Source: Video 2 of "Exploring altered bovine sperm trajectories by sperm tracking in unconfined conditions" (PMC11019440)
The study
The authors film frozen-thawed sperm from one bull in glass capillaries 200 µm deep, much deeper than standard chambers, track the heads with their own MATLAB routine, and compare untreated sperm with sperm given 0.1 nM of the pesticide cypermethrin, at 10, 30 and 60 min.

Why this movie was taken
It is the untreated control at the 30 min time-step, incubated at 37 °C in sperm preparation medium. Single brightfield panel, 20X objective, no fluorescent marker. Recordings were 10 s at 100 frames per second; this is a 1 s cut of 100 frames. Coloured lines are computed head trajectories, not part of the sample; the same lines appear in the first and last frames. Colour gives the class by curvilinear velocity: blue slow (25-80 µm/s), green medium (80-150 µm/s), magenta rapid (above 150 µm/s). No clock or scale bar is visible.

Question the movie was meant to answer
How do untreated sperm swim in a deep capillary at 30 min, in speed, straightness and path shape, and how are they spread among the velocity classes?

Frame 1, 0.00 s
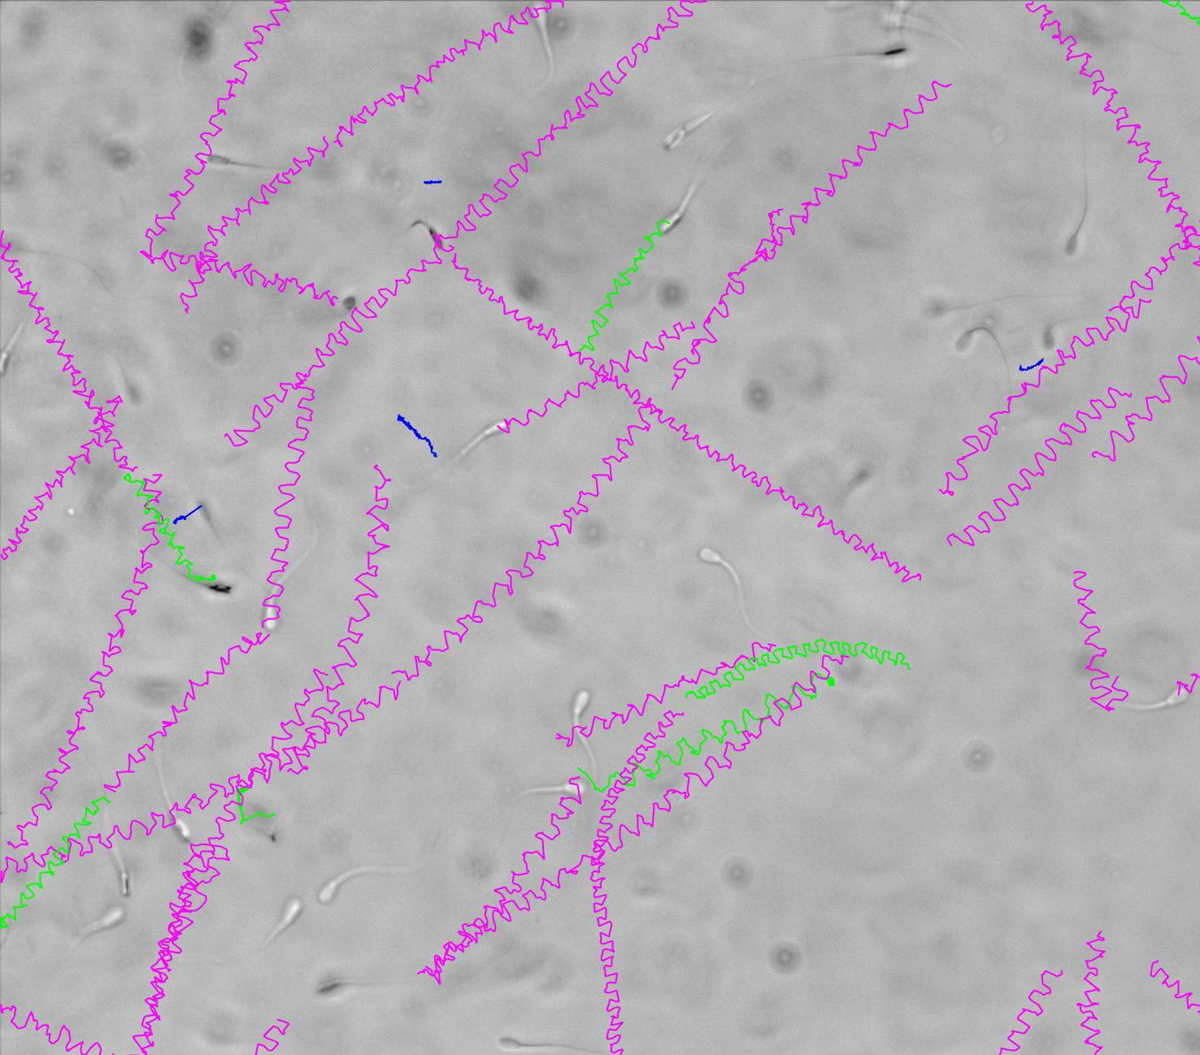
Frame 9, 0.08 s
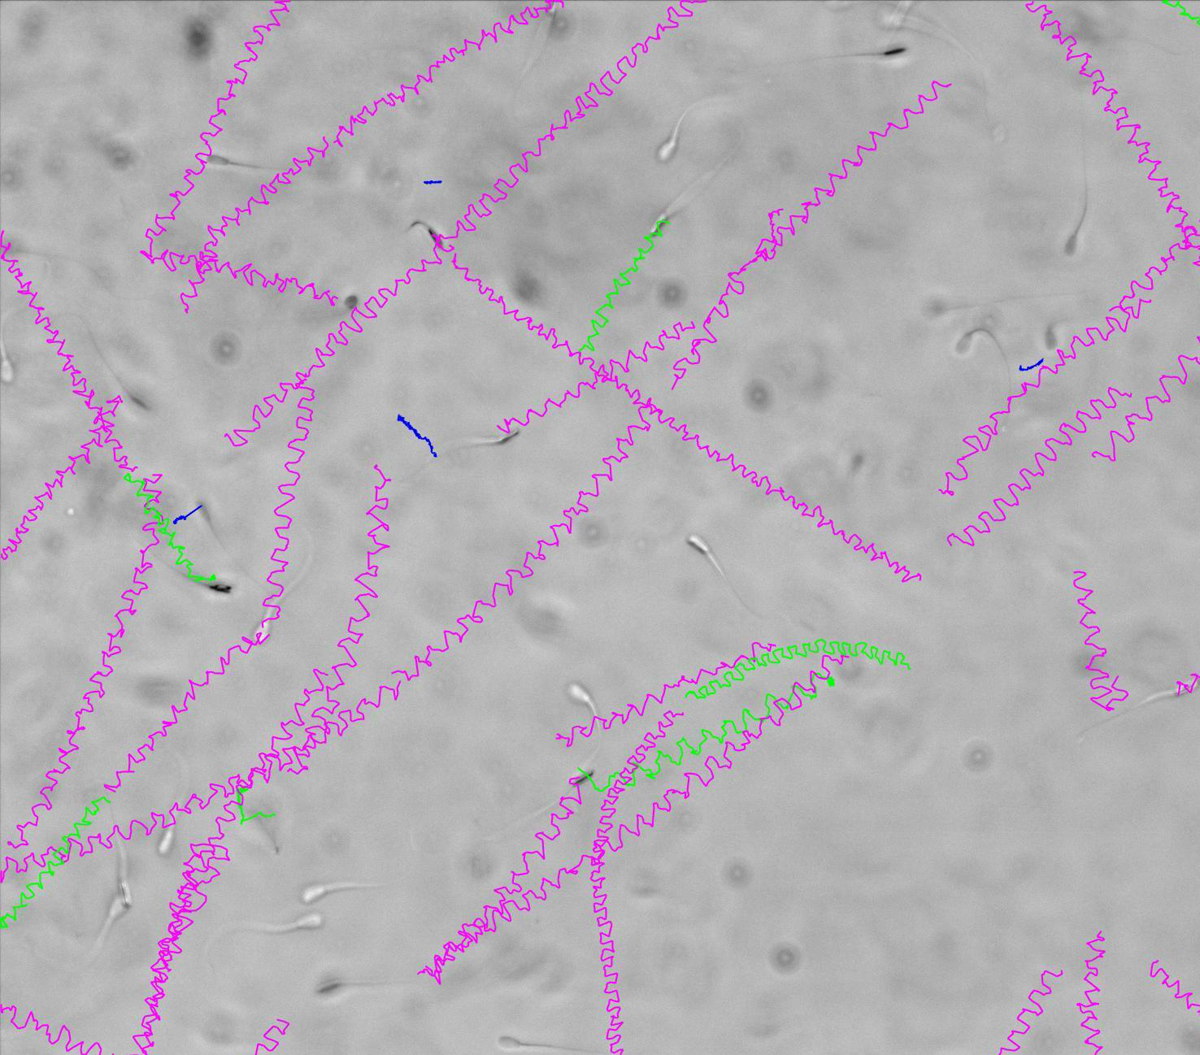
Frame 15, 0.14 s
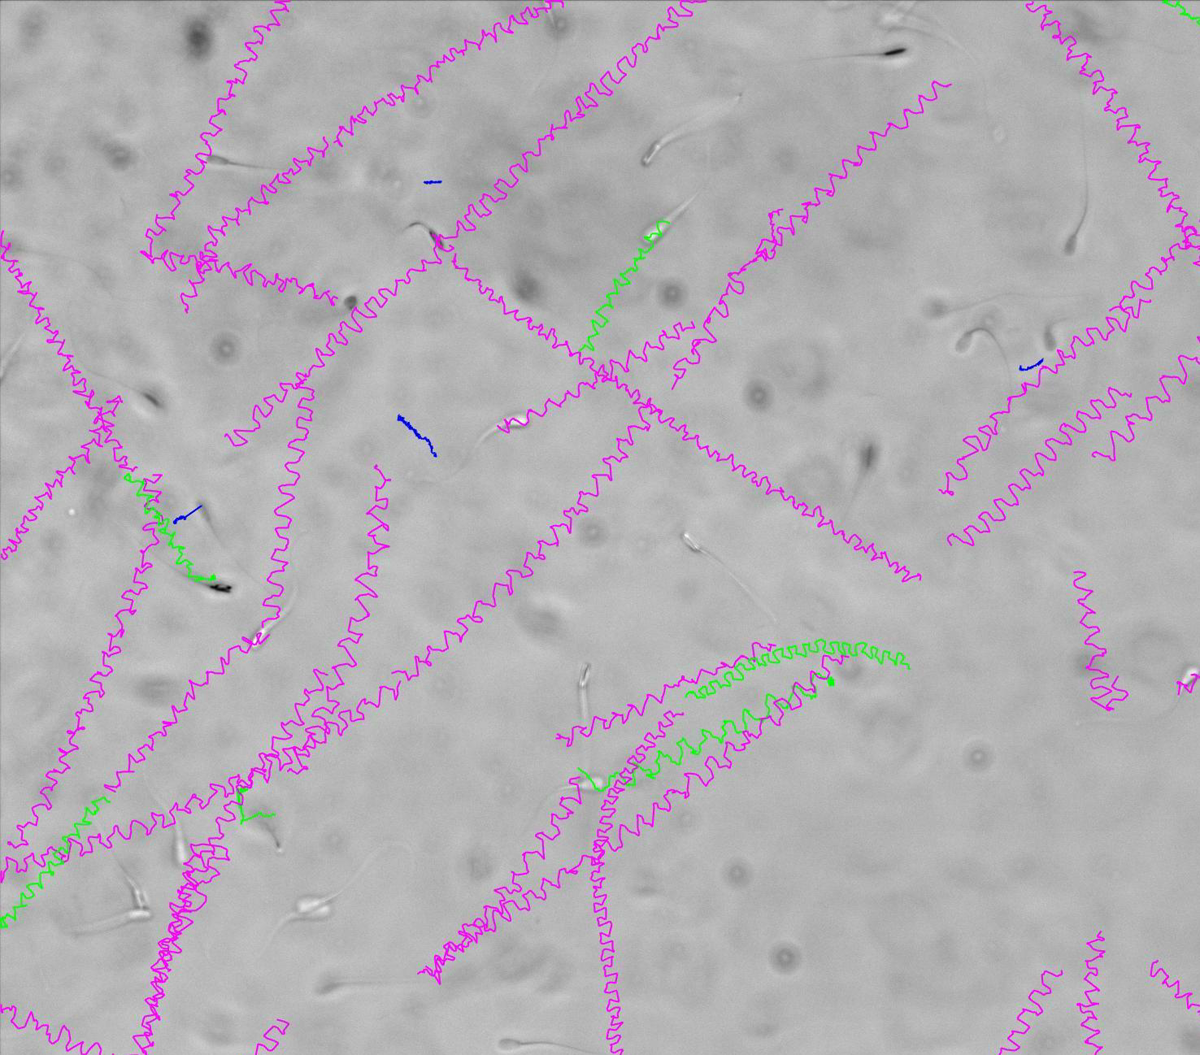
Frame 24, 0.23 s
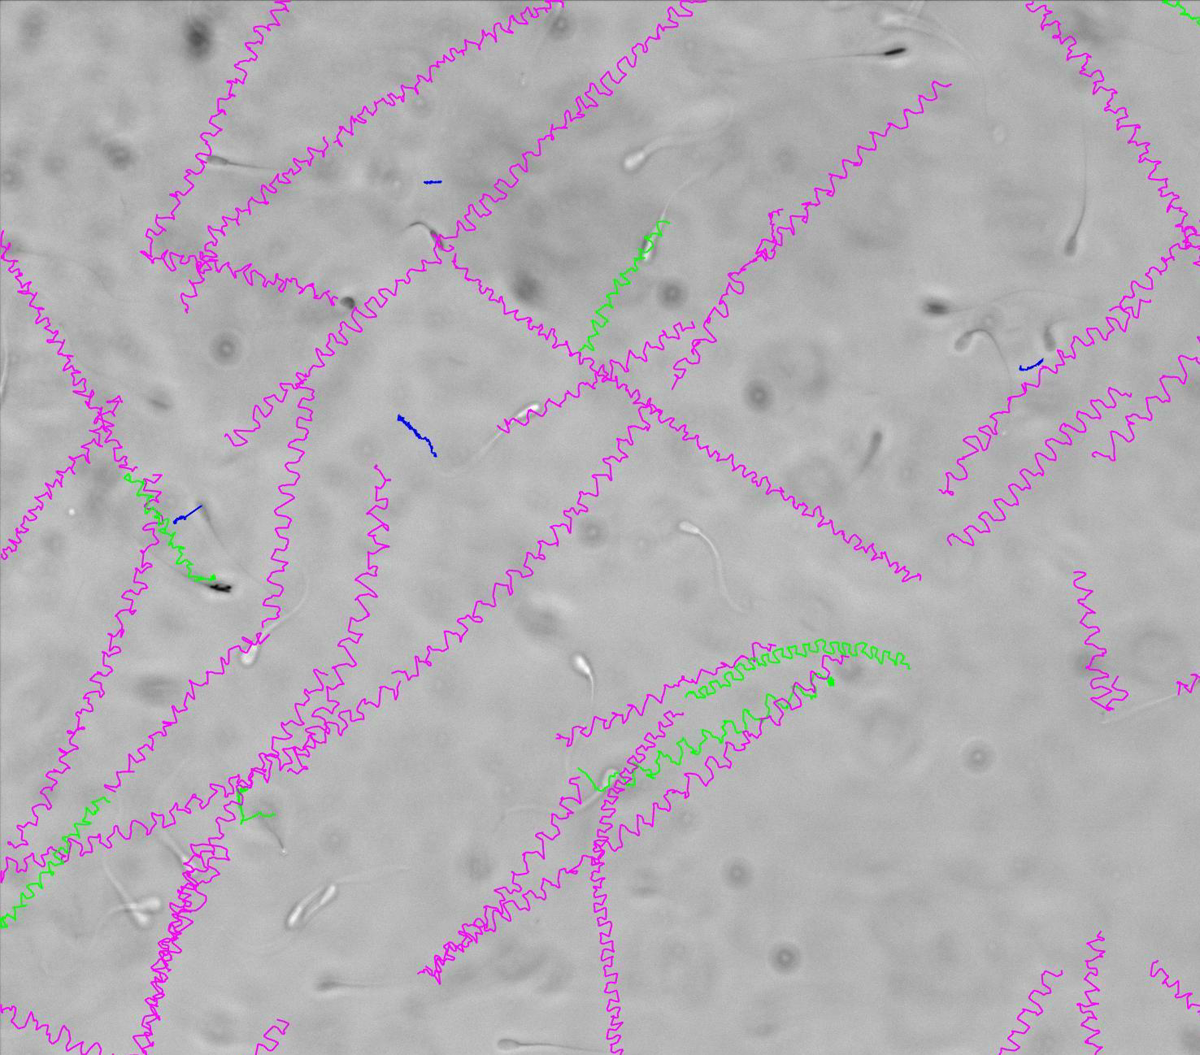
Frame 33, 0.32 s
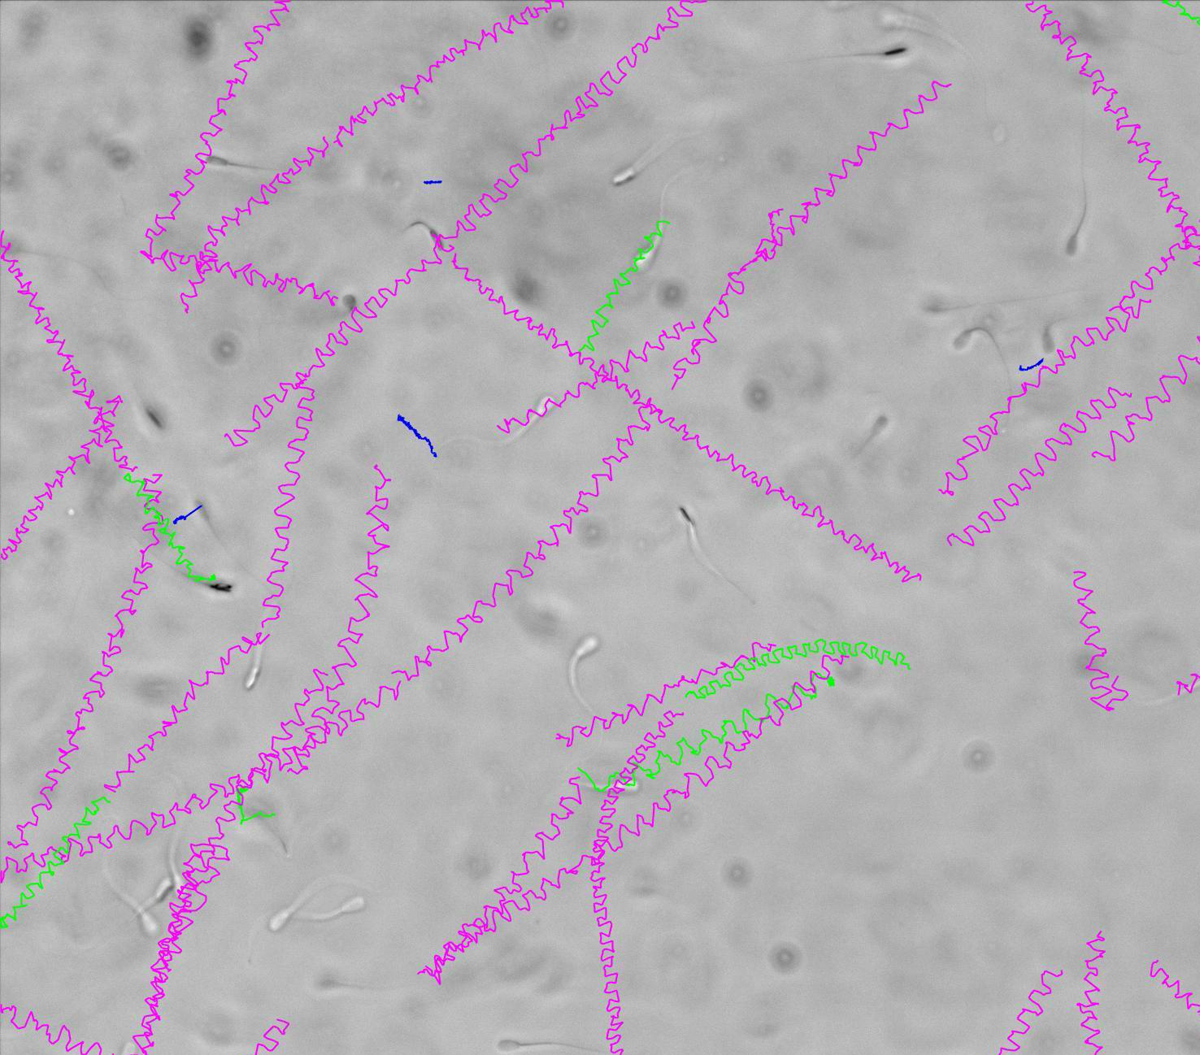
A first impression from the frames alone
The visible head swing is probably not the flagellar beat but its slow sideband (beat minus roll). Seen and measured earlier: heads swing at about 6-12 Hz, flat heads turn edge-on 14-20 times a second, and tails carry a faster component near 24-29 Hz that about equals swing rate plus edge-on rate in nearly all nine cells. Inference: a roughly planar beat of 16-20 Hz, in a plane rolling 7-10 turns per second, viewed in projection, gives components at beat minus roll and beat plus roll, with two edge-on views per roll. It would also explain uneven half-swings and the apparent tempo changes in one cell (0.15 s, later 0.12-0.13 s). If right, a zigzag-based beat-cross frequency in a deep chamber reports a difference frequency, and a drug that changes rolling alone would look like a change in beating.

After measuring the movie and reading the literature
Rolling makes sperm appear to beat slower
In the clearest bull sperm of this deep-chamber movie, the swing rate of the head, the rate at which the flat head turns edge-on, and a faster tail rhythm add up as expected if the visible swing is the tail beat minus the body's spin, so the swing (about 10 per second) probably understates the true beat (about 18).

Seen from above, these sperm zigzag about ten times a second, and it is natural to read that as the tail beat. The best-tracked cells suggest otherwise. No 3D or thin-chamber recording exists to settle it, so the cause is inferred from projected motion.

What is seen: each clear swimmer carries three tempos. The head swings, the flat head turns edge-on 14-20 times a second, and front tail and head tilt carry a weaker line at 23-29 Hz. In six of nine hand-tracked cells the fast rate equals swing plus edge-on rate within 0.4 Hz. One more agrees only in head channels, one misses by 1.35 Hz and one is hidden by overlay. Swapping edge-on rates between cells breaks the match (p=0.003). Over five distinct movies 25 of 42 automatic tracks fit within 0.6 Hz, against 6.7 on average and 15 at most when shuffled within movies; 17 do not fit. Four movies pass individually and Video 6 (3 of 4) does not.

Harmonics of a single beat do not explain this: two or three times the swing rate fits 2 and 3 of 42 tracks, and 21 of 34 cells without a 2:1 ratio still obey the sum rule. If flashing merely modulated the tracked position, the difference frequency should rise too; in the stack it does not, although in cell F the two are equal.

A nearly flat beat carried round by a rolling cell predicts two edge-on views per turn and projected lines at beat minus and beat plus roll. It also predicts a fixed phase near 180 degrees if the beat lies in the plane of the head; cells obeying the rule cluster at -150 to -158. Velocity ratios of 0.63 at the head and 1.18 in the tail explain why the slow line dominates head tracks. Inferred for seven main-movie cells: beat 17.9 +/- 1.2 Hz, roll 7.9 +/- 0.9 turns/s. Direct neck-bending tests were too noisy, and time-resolved phase coherence separated cells weakly.

The paper measures speed and linearity, omits beat-cross frequency, and shows head flashes in Figure 1E without comment. The principle is in print for human sperm, and a locked, twofold case in mouse. Bull holography reports about 12 Hz beat-cross and 24-26 Hz head-frame beats, not connected in the passages read, with a beat higher than inferred here. What is new is the unlocked bull case: swing is 0.28-0.67 of inferred beat in 25 tracks.

Video 5, labelled cypermethrin 30 min, is pixel-identical to this control.

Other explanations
R1 Swing is the beat, fast line its 2nd or 3rd harmonic. Against: 2 and 3 of 42 within 0.6 Hz, no stacked excess. For: G and H (near 1:2:3) cannot exclude it; of the eight cells near 2:1 four fit the sum rule. About 4%.
R2 Flashing of the head modulates the measured position. It should give |edge-slow| as strongly as the sum. Against: no stacked excess there; in E 0.027 of slow power against 0.255 at the sum, with 0 and 3 missing tail points of 100 at 25 and 35 px. For: in F the two are equal (0.263 vs 0.260) and in A, G and H the difference merges with the slow line, so it is not excluded cell by cell. About 5%.
R3 Back-and-forth rocking locked to the beat. It predicts a locked edge/slow ratio; among the hand-tracked cells this runs from 1.1 to 2.1. Sense of rotation is not visible in brightfield. About 4%.
R4 Elliptical or helical beat plus rolling: same two frequencies, so beat minus roll still holds and only 'planar' changes. A variant.
R5 Aliasing at 100 fps: a true line above 50 Hz is not expected for bull sperm (established knowledge). About 2%.

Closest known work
Nearest: PMC8249298 (opened): holographic 3D human sperm; continuous roll 7.8 +/- 2.7 turns/s; states that in rolling sperm a 2D projection 'will contain frequency contributions due to rolling' and may look non-periodic. Same principle. Left as new: bull, a per-cell sum rule tested against shuffling, and the link to head-swing rate.
PMC4354980 (opened by keyword): mouse; projected wave 3.1 Hz, true beat taken as twice that because the cell flips each beat; flash rate equals beat rate. The locked special case; most bull cells counted here are not at that ratio.
PMC6199306 (opened): bull, 500-600 um chamber, 300 fps holography; mean BCF about 12 Hz, spin 26-38 rad/s, beat 24 and 26 Hz in the head frame of two example cells. Both tempos, not connected in the passages read. It speaks partly against my numbers: its head-frame beat is higher than my 18-19 Hz, and its mean spin (4-6 turns/s, my conversion) does not close the gap between 24-26 and 12 Hz.
PMC8387022 (keyword): bovine rolling and viscosity, 20 Hz model beat; no frequency mixing found. PMC11809349 (keyword): simulated spinning and precession; 2D CASA may miss detail. PMC6023239: abstract only. Older bull literature lies mostly outside the searchable corpus and was not checked.

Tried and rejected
Simple peak linking lost heads when edge-on; replaced by guided tracking. Neck angle and tail curvature: too noisy or missing. Tail beyond about 45 px: many missing frames. Roll-rate line (edge/2): only weakly above surroundings, not relied on. Phase-coherence surrogate: modest separation (0.91 vs 0.74). Pooled shuffling across movies (null 3.9 of 42) overstated the contrast and was replaced by within-movie shuffling (null 6.7). Video 6 is not significant by itself. The negative slope of swing on roll (main -0.80, r -0.50; Video 3 -1.17; Video 4 -1.25) uses selected cells and small samples. No control-versus-CYP comparison: one replicate, separate samples, mislabelled movie.

